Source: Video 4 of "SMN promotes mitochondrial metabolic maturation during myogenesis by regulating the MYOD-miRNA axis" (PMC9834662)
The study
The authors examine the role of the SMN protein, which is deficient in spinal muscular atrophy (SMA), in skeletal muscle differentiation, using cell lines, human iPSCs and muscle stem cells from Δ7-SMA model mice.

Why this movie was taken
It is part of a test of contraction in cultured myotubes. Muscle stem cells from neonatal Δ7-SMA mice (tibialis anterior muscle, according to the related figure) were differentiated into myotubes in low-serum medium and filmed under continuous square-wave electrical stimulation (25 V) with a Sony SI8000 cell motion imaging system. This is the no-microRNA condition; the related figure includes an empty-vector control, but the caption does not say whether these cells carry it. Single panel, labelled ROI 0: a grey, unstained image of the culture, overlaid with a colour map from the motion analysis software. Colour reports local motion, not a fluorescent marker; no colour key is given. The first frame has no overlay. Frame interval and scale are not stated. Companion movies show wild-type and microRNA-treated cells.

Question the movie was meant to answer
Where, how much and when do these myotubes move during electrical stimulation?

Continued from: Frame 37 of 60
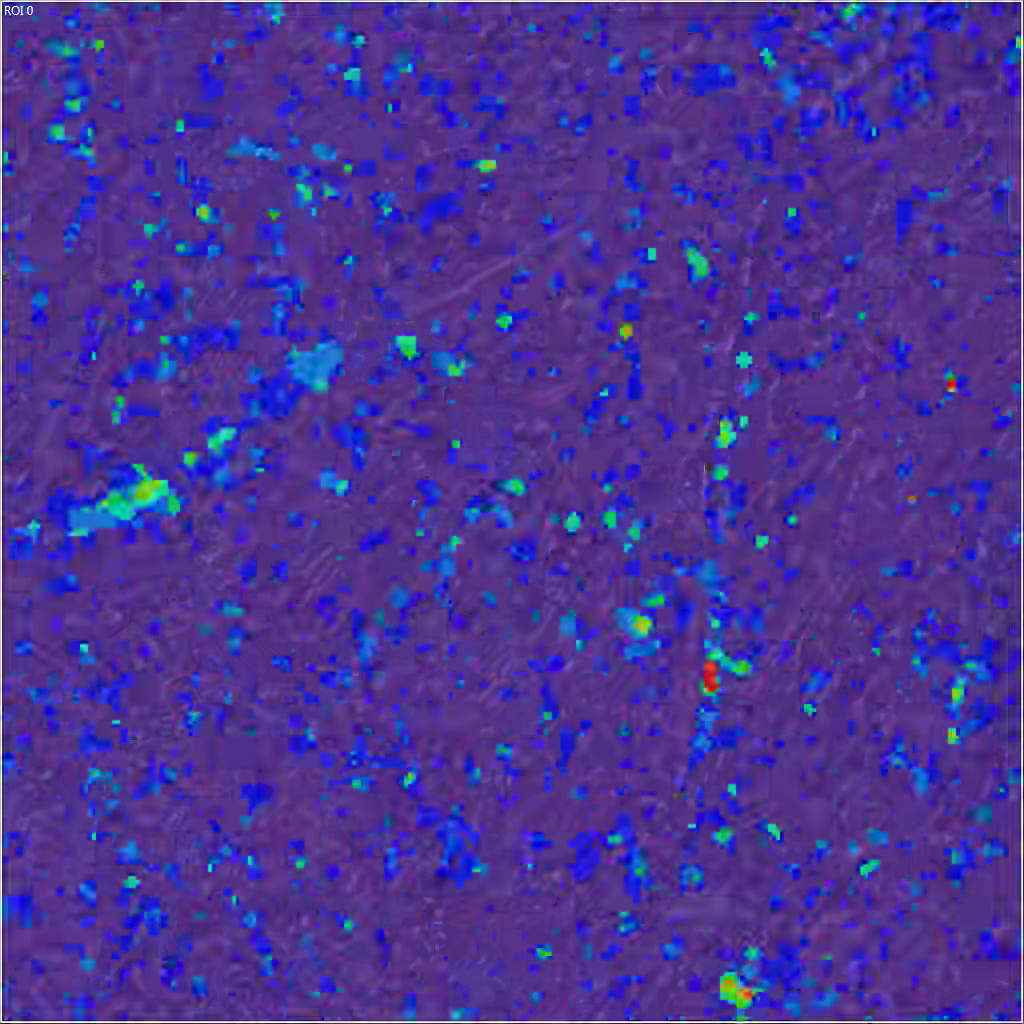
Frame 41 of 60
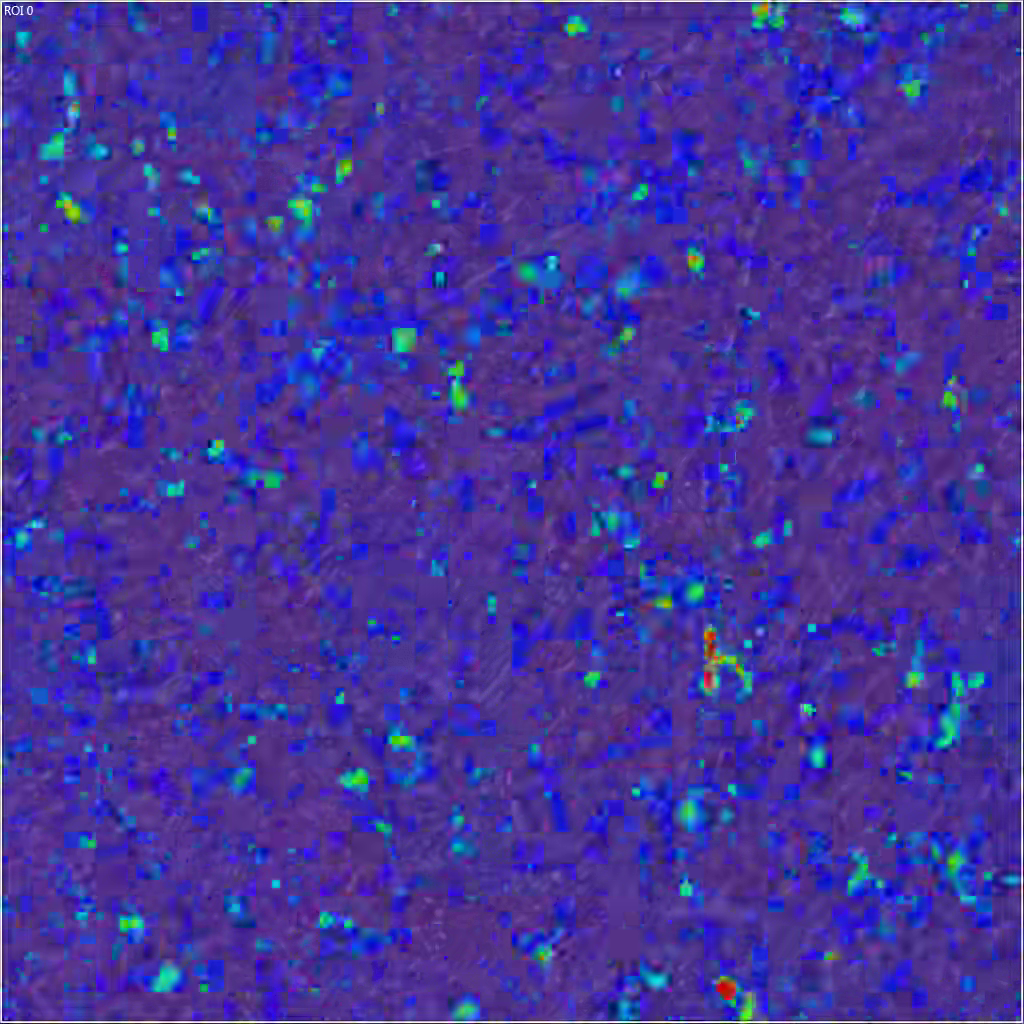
The oblique and upright muscle relaxes again while the map stays largely silent along it. The lower oblique stretch, displaced since frame 37, is sliding back over several frames, and the upright myotube's edge has almost regained its resting position by frame 41. Neither return makes a band, as expected of slow re-lengthening under falling calcium.

The brightest signal is a forked patch across the upright myotube's edge, built up over three frames. It is not a sustained local contraction that can be trusted: the side branch follows a ringed, out-of-focus particle that is drifting slowly past, and the stem sits on the smooth edge, where tracking is poor. While the patch brightens, the nearby myotube edge relaxes in the unprocessed film rather than pulling. The spot near the culture's edge is a similar shadow.

Signal also rises across the culture in the last frame without outlining myotubes. The field as a whole does not shift, so this is probably tracking noise and not wider recruitment of the SMN-deficient cells.

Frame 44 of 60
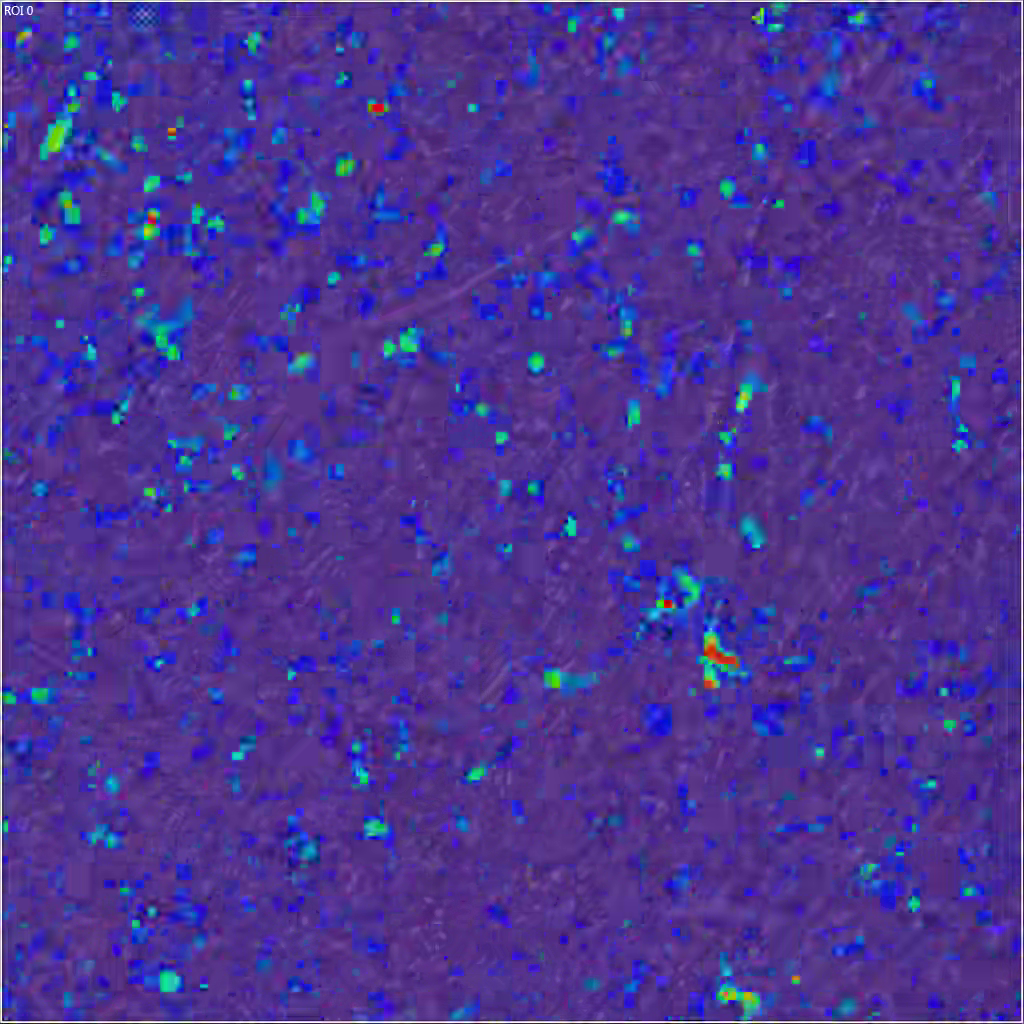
The contractile cells are nearly back at rest and do not respond between their regular events. The lower oblique stretch is completing its slow return, the upright myotube holds its resting position, and neither carries a continuous band. A broken line down the upper part of the upright myotube at frame 42 is not matched by a shift of its edge in the unprocessed film, so it is probably not a twitch.

The persistent activity beside and across the upright myotube shrinks, flares and is now an intense patch slanting into the neighbouring cells. Its waxing and waning looks like weak twitching, but the ringed shadows of two floating particles lie over this place and have drifted together since they first brightened. Their wavering explains both the irregular timing and the sideways spread across cell boundaries. The diffuse flicker of frame 41 eased by frame 43, and the scattered compact spots that have returned outline no myotube.

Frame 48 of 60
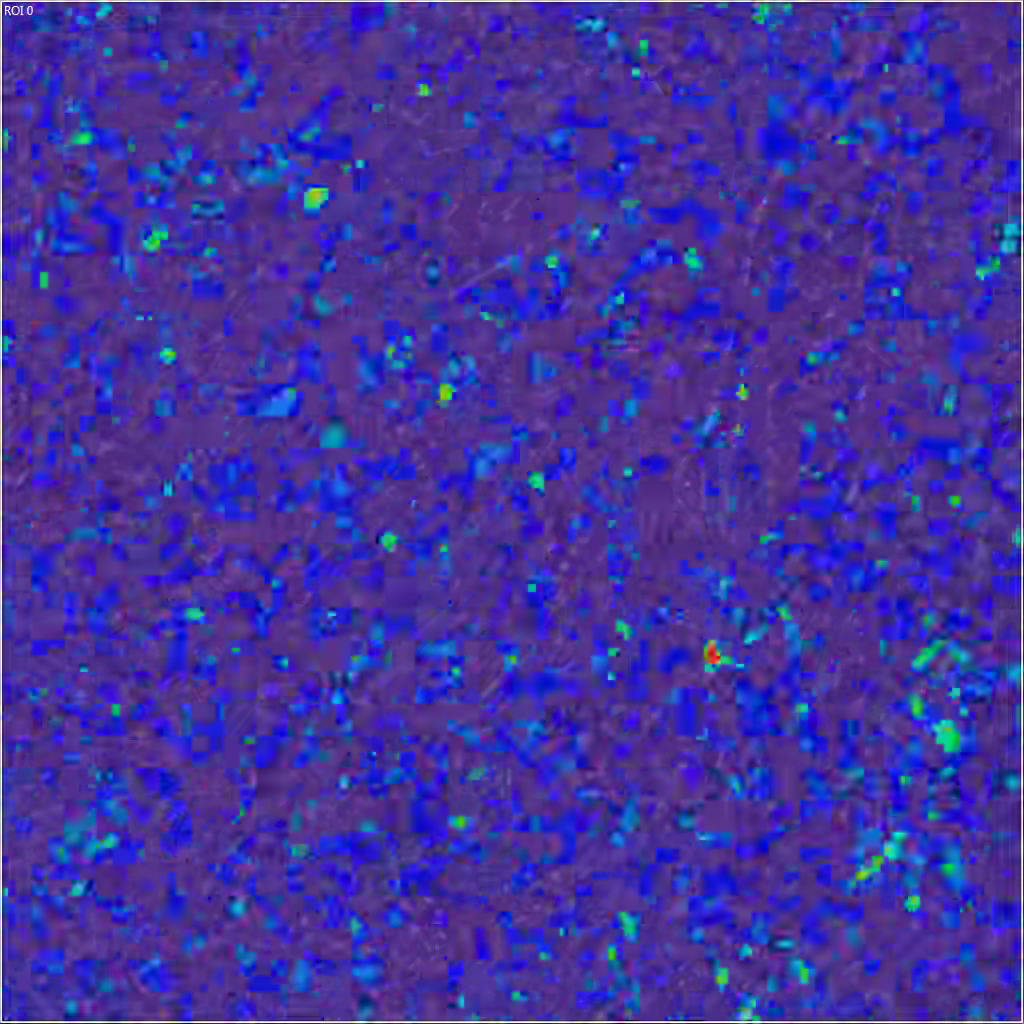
The muscle stays at rest between contractions: the oblique line and the upright myotube keep their positions through these frames. Continuous stimulation would be expected to leave such pauses if each pulse evokes a single twitch and SERCA clears the calcium before the next one.

The patch across the upright myotube's edge nearly vanishes, returns along a short stretch, fades and comes back as a compact core. No matching movement of the edge is seen in the unprocessed film, and this site has kept no regular rhythm. The flicker of a poorly trackable edge beneath a drifting shadow explains it better than a few sarcomeres switching on and off.

Weak signal has thickened across almost the whole culture in the last frame, again without outlining myotubes or shifting the field. Similar surges came at frames 9, 17, 25 and 41, so they have a rhythm of about eight frames, half the interval between contractions. Stimulation or the recording could impose it, but its spread over unfused cells argues against muscle contraction. Groups of patches toward one side are too broken to call another cell moving.

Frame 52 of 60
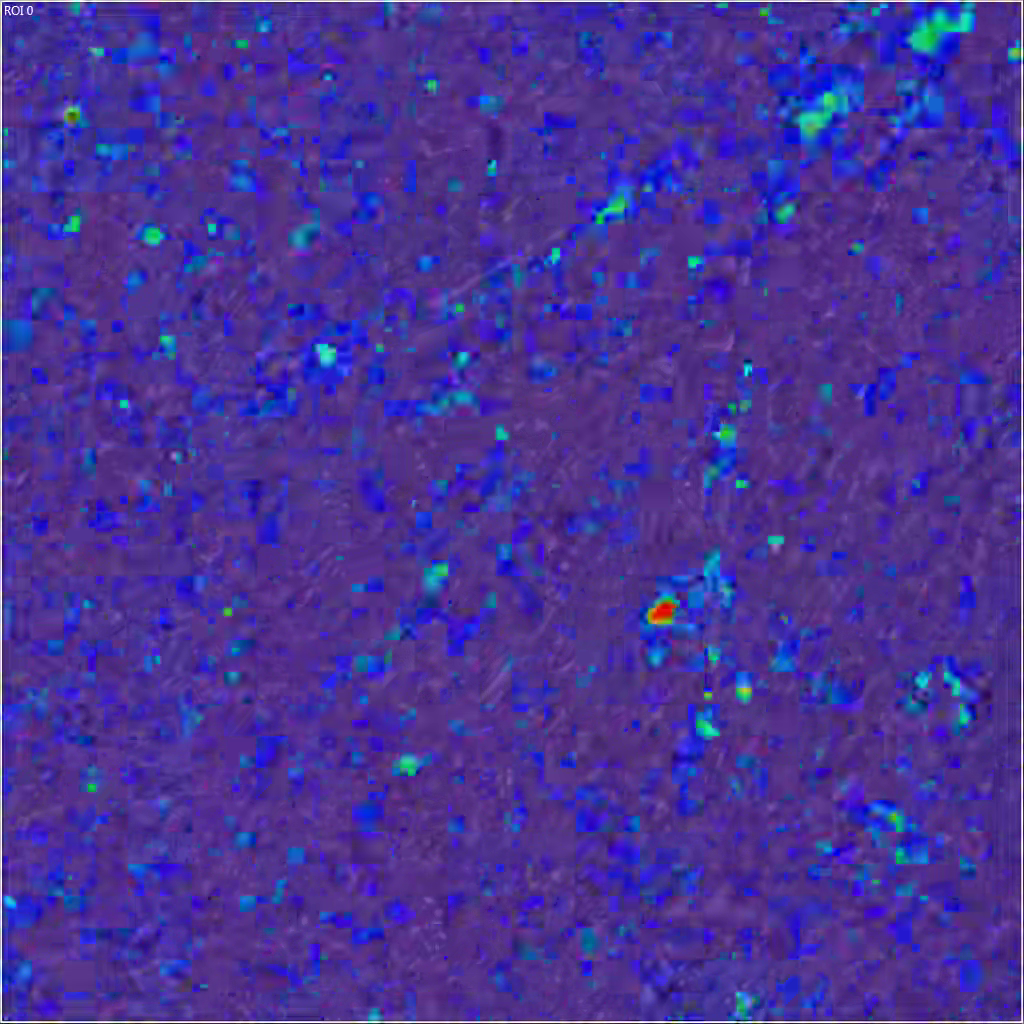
The muscle begins another event after a long rest. A chain of motion appears within one frame along the upper oblique line, running from the visible myotube's upper end toward the culture's corner, while the lower stretch is still quiet. Broken motion returns along the upright myotube, whose edge starts to shift in the unprocessed film at the same time. Joint onset in separate cells while the cell layer quietens fits one pulse reaching both. The upper oblique stretch has now stirred at frames 3, 19, 35 and 52, intervals of 16–17 frames, as expected of paced stimulation. Its motion is much weaker than at frame 35, so either the response varies or the frame catches only part of it.

The most intense patch, beside the upright myotube, is not part of this response. It built up from frame 49, before the muscle moved, and it has shifted by more than the myotube's width since it first brightened, in step with a ringed shadow in the unprocessed film. A particle floating in the medium drifts this way; a contracting cell returns to its place.

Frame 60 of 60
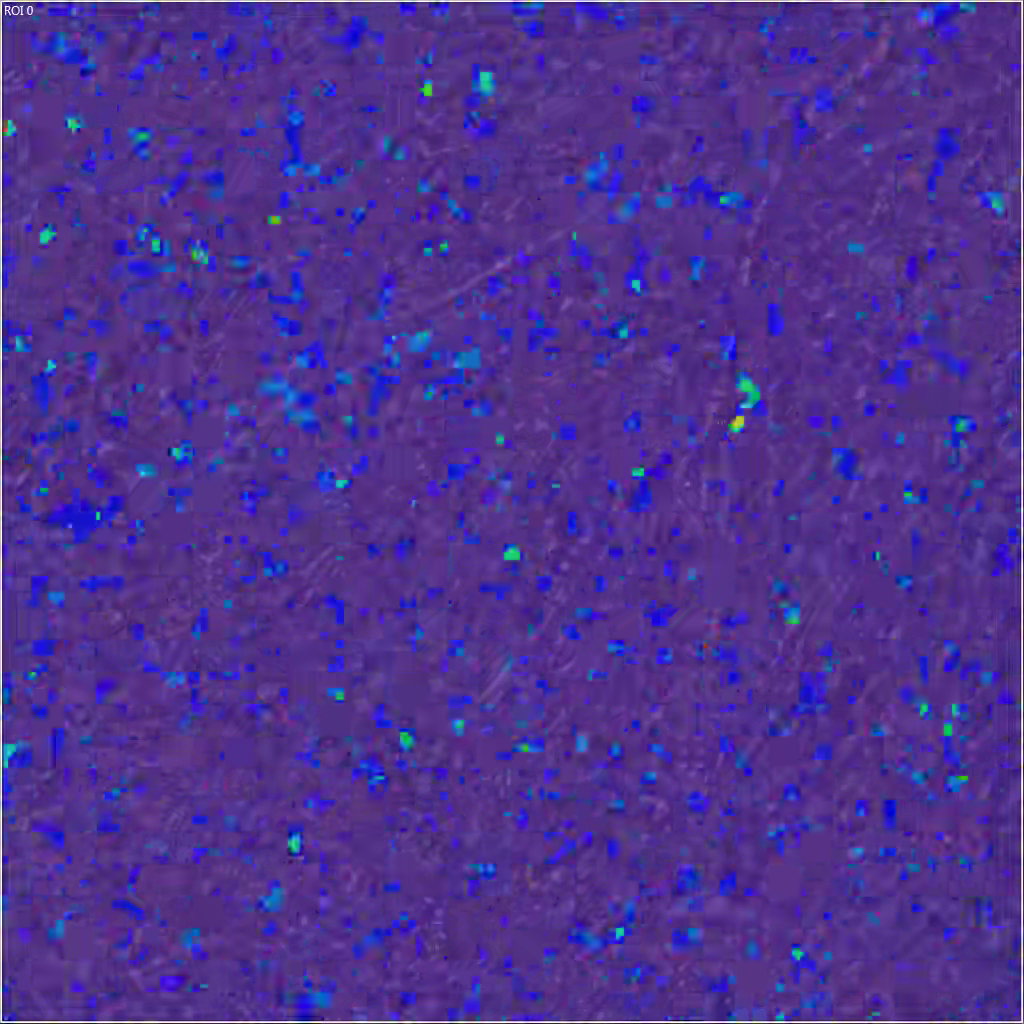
The lower oblique stretch contracts strongly, one frame after the upper stretch stirred. At frame 53 it moves intensely, brightest toward its far end, and the band is gone one frame later. In the unprocessed film the stretch stays displaced for about three frames and then slides back, regaining its starting position by about frame 60. The upright myotube follows a similar course. Fast shortening and slower relaxation, repeated in separate cells, are what a twitch driven by calcium release and reuptake should look like.

The lower stretch has now moved at frames 4, 20, 37 and 53, 16–17 frames apart. The upper stretch went first each time, by one or two frames, which fits end-to-end cells with different delays or one cell tugging the next.

Weak signal rises again around frame 57 and outlines no myotube. The patch beside the upright myotube stays bright through frame 59 and then quietens; it follows drifting debris. The short patch left high on the upright myotube shows no matching movement in the unprocessed film. Some SMN-deficient myotubes thus contract repeatedly, though few do so visibly. Whether SMN loss causes this needs more than one field of each genotype.

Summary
A myotube twitches when depolarisation opens ryanodine receptors, calcium lets myosin pull on actin, and SERCA then clears the calcium. Frame 1 shows a few long myotubes among crowded, probably unfused cells; no nuclei or striations are resolved.

An oblique line of muscle contracted four times. Its lower stretch moved at frames 4, 20, 37 and 53, each time one or two frames after the upper stretch (3, 19, 35 and 52, faintly at 3 and 19). Each band lasted about one frame, but the companion unprocessed film of this field shows the cells stayed displaced and slid back over roughly seven to ten frames: fast shortening, slow relaxation. The upright myotube shifted with the later three events, and its thin line at frame 23 coincides with its recoil.

The most persistent bright patches, beside and across the upright myotube and near the culture's edge, are probably not contraction. They coincide with ringed, out-of-focus shadows that drift slowly in one direction, as debris in the medium would, or lie on smooth surfaces that are hard to track. Diffuse flicker, roughly every eight frames, outlined no myotube and came without a shift of the whole field, so it is probably noise in the motion estimate.

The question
Where: contraction is seen along the oblique line and, more weakly, the upright myotube; in the unprocessed film a few other slender stretches shift with them. How much: bands cover only a few per cent of the culture at most, and the measured shifts are under one pixel, less than a thousandth of the field's width; without a colour key or scale, no speed or shortening can be given. When: every 16–17 frames. The wild-type map peaks at frames 10, 27, 43 and 60, nearly the same interval, so the stimulator probably sets the pace, though neither film marks a pulse. In the wild-type film motion spreads over a much larger part of the field and a second wave follows each onset, probably relaxation. That suggests fewer or weaker contractions here, but map scales may differ and each film is one field.

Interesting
1. The upper oblique stretch moves before the lower in all four events. End-to-end cells may respond with different delays, or one may tug the next. I am fairly sure of the order, since it repeats, though two of the early upper signals are faint; I am unsure of the cause. A membrane dye with fast calcium imaging would show cell boundaries and which stretch activates itself.

2. Relaxation takes several times longer than shortening and leaves no band on this map. Calcium reuptake, slow cross-bridge detachment or weak elastic recoil could set its pace. In muscle of SMNΔ7 mice, other work found altered sarcoplasmic reticulum and triads (PMC11595111), which makes calcium handling worth testing. Confidence in the slow return is good, in any SMN effect low. Calcium imaging of both genotypes at the same pulse rate, with SERCA partly blocked, would separate these causes.

3. The brightest places on a motion map need not be the contracting ones. Drifting debris outshone muscle for many frames here, so total motion would overstate contraction. Confidence is high for the drifting, ringed patches and moderate for the fixed patch on the myotube's edge. Averaging in step with the pulses, washing the culture, or adding a myosin inhibitor would show how much of the signal is muscle.

